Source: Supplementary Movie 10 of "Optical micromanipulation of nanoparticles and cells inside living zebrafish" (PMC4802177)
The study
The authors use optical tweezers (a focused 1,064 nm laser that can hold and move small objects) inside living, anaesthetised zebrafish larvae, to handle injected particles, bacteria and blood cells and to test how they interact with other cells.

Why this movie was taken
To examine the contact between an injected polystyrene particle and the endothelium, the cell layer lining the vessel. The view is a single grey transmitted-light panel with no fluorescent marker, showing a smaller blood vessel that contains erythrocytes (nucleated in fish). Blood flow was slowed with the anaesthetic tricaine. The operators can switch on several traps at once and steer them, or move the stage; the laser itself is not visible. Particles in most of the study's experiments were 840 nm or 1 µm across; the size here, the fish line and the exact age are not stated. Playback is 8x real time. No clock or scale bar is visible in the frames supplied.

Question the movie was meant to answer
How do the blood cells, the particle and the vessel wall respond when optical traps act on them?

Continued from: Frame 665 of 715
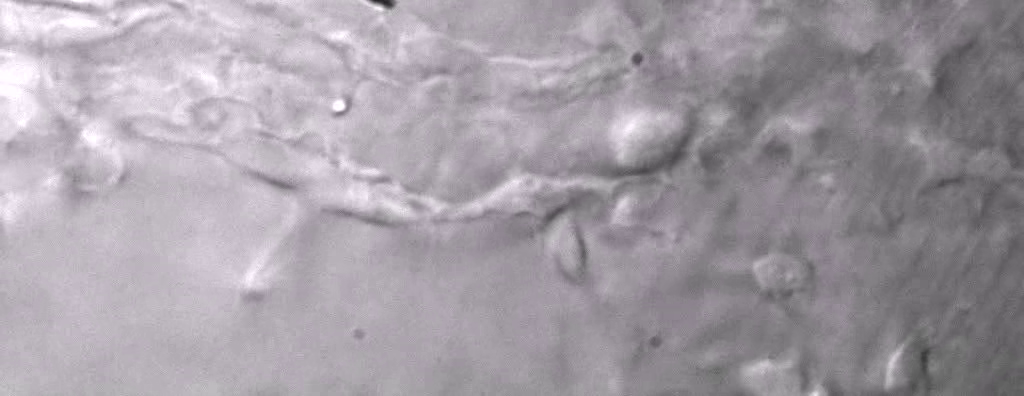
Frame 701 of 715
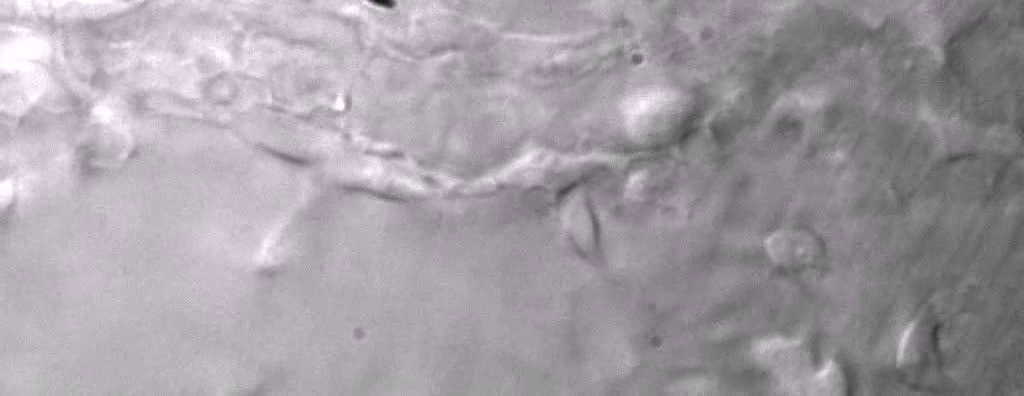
The trap still holds the particle, and the strand from the endothelium keeps lengthening. Both walls and the cells outside creep the same way by about one and a half bead diameters, as in a stage move. The bead stays fixed in the optics, so it ends farther from its original wall and meets a border of the opposite wall. The strand now runs as a fine line from the tip of the cone in the retreating wall to the bead, three to four bead diameters long, and becomes fainter as it extends. A membrane tether thinning under load would do this and so would fit an elastic bond that has not broken. A fold or cell border crossing that spot is less likely, because the line ends at the bead while the tissue moves past. The bead finishes as a smaller, dark-edged spot, probably because the opposite border overlaps it.

The erythrocyte travels almost fully with the vessel, which weakens the second-trap reading. It stays a smooth oval without clear deformation, and flow remains stopped.

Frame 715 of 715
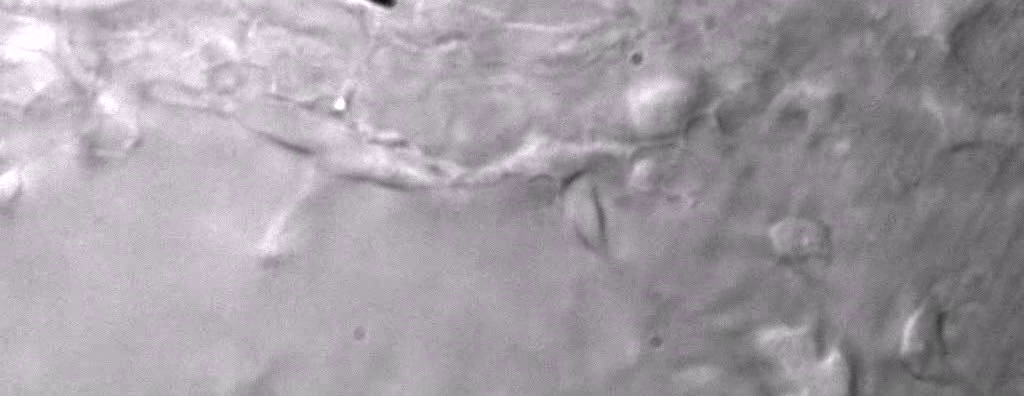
The trap still holds the particle as the vessel moves past, with no release or snap-back before the movie ends. The walls, the large erythrocyte and the cells outside creep together by roughly another half of a bead diameter, in the same direction as before, while the bead stays fixed in the optics. It ends about five of its own diameters from the place on the wall where this pull began, against a border of the opposite side of the lumen.

The fine line toward the original wall is now very faint, but a short dark tail on the bead still points back along it, and there is no visible break or recoil. A membrane tether thinned by stretching would fit; contact with the opposite border makes the tail less certain. A cone remains in the original wall at the base of the line, as a tether would require, though a fold cannot be excluded without a membrane label.

The erythrocyte moves with the vessel, which again weakens the second-trap reading, and it deforms little. Flow remains stopped.

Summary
Erythrocytes travel through this vessel inside a thin endothelial tube. Tricaine has nearly stopped the flow, but the tissue still pulses rhythmically, probably with the heartbeat. That pulse gives a built-in test: a particle stuck to the wall follows it, and a trapped particle does not. Times are frame numbers, because no clock is shown.

From frames 1 to about 239 the particle, seen as a dark body, follows every pulse, so it is attached to the endothelium. Between 121 and 263 weak flow moves the blood cells in steps; one pointed cell lags beside the particle, then two erythrocytes squeeze past each other and stall.

At about 241 a trap captures the particle, which comes into focus and stops following the pulse. As the tissue moves on, the wall is drawn into a cone (about 305–333). At about 335 the particle springs back and is carried by the wall until 453. The tissue leaves and returns through stage moves or cuts (455–477), and the bead comes back at the same spot on the wall. At 479 the trap recaptures it at its earlier position. To 715 the vessel moves past the bead, which ends about five of its diameters from its starting place on the wall, with a cone and a lengthening strand between them.

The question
The movie answers this well for the particle and the wall. Trapped, the particle stays within a small fraction of its diameter of one place in the optics; released, it rides the wall. The endothelium yields: it forms a cone, recoils when the particle escapes, and is probably pulled into a long tether the second time. Adhesion is therefore firm enough to beat the trap once, yet lets the particle slide along the wall. Erythrocytes rotate, squeeze past each other and change outline, but trapping of them is not established; the small lag of one cell near 665 is not a firm hold. Laser state is hidden, and depth and focus changes limit what the outlines show.

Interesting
First, a strand reaches from the original wall to the bead and lengthens to about four bead diameters (631–715). It is absent from that place before the bead is pulled through, grows out of a cone in the wall and thins as it extends. Tethers are pulled from cells in culture with optically trapped beads (PMC3701085). I am fairly confident that it is a membrane tether, though a fold cannot be excluded. Labelling the endothelial membrane and switching the trap off would test it: a tether should recoil.

Second, the two pulls end differently. In the first the wall takes the particle back after nearly one diameter of stretch (335); in the second the trap keeps it through about five. Slower pulling, more laser power or a smaller contact that flows into a tether could explain this. I am sure of the difference, not of its cause. Recording laser power and pulling at set speeds after set contact times would test it.

Third, the pointed erythrocyte lags beside the wall and particle before moving on (141–183), without a visible tether. Brief adhesion, crowding or trapping could explain it, although the particle itself is not trapped then. I am fairly sure of the delay and unsure of its cause. Tracking many erythrocytes past bare and bead-bearing wall with lasers off would separate these.

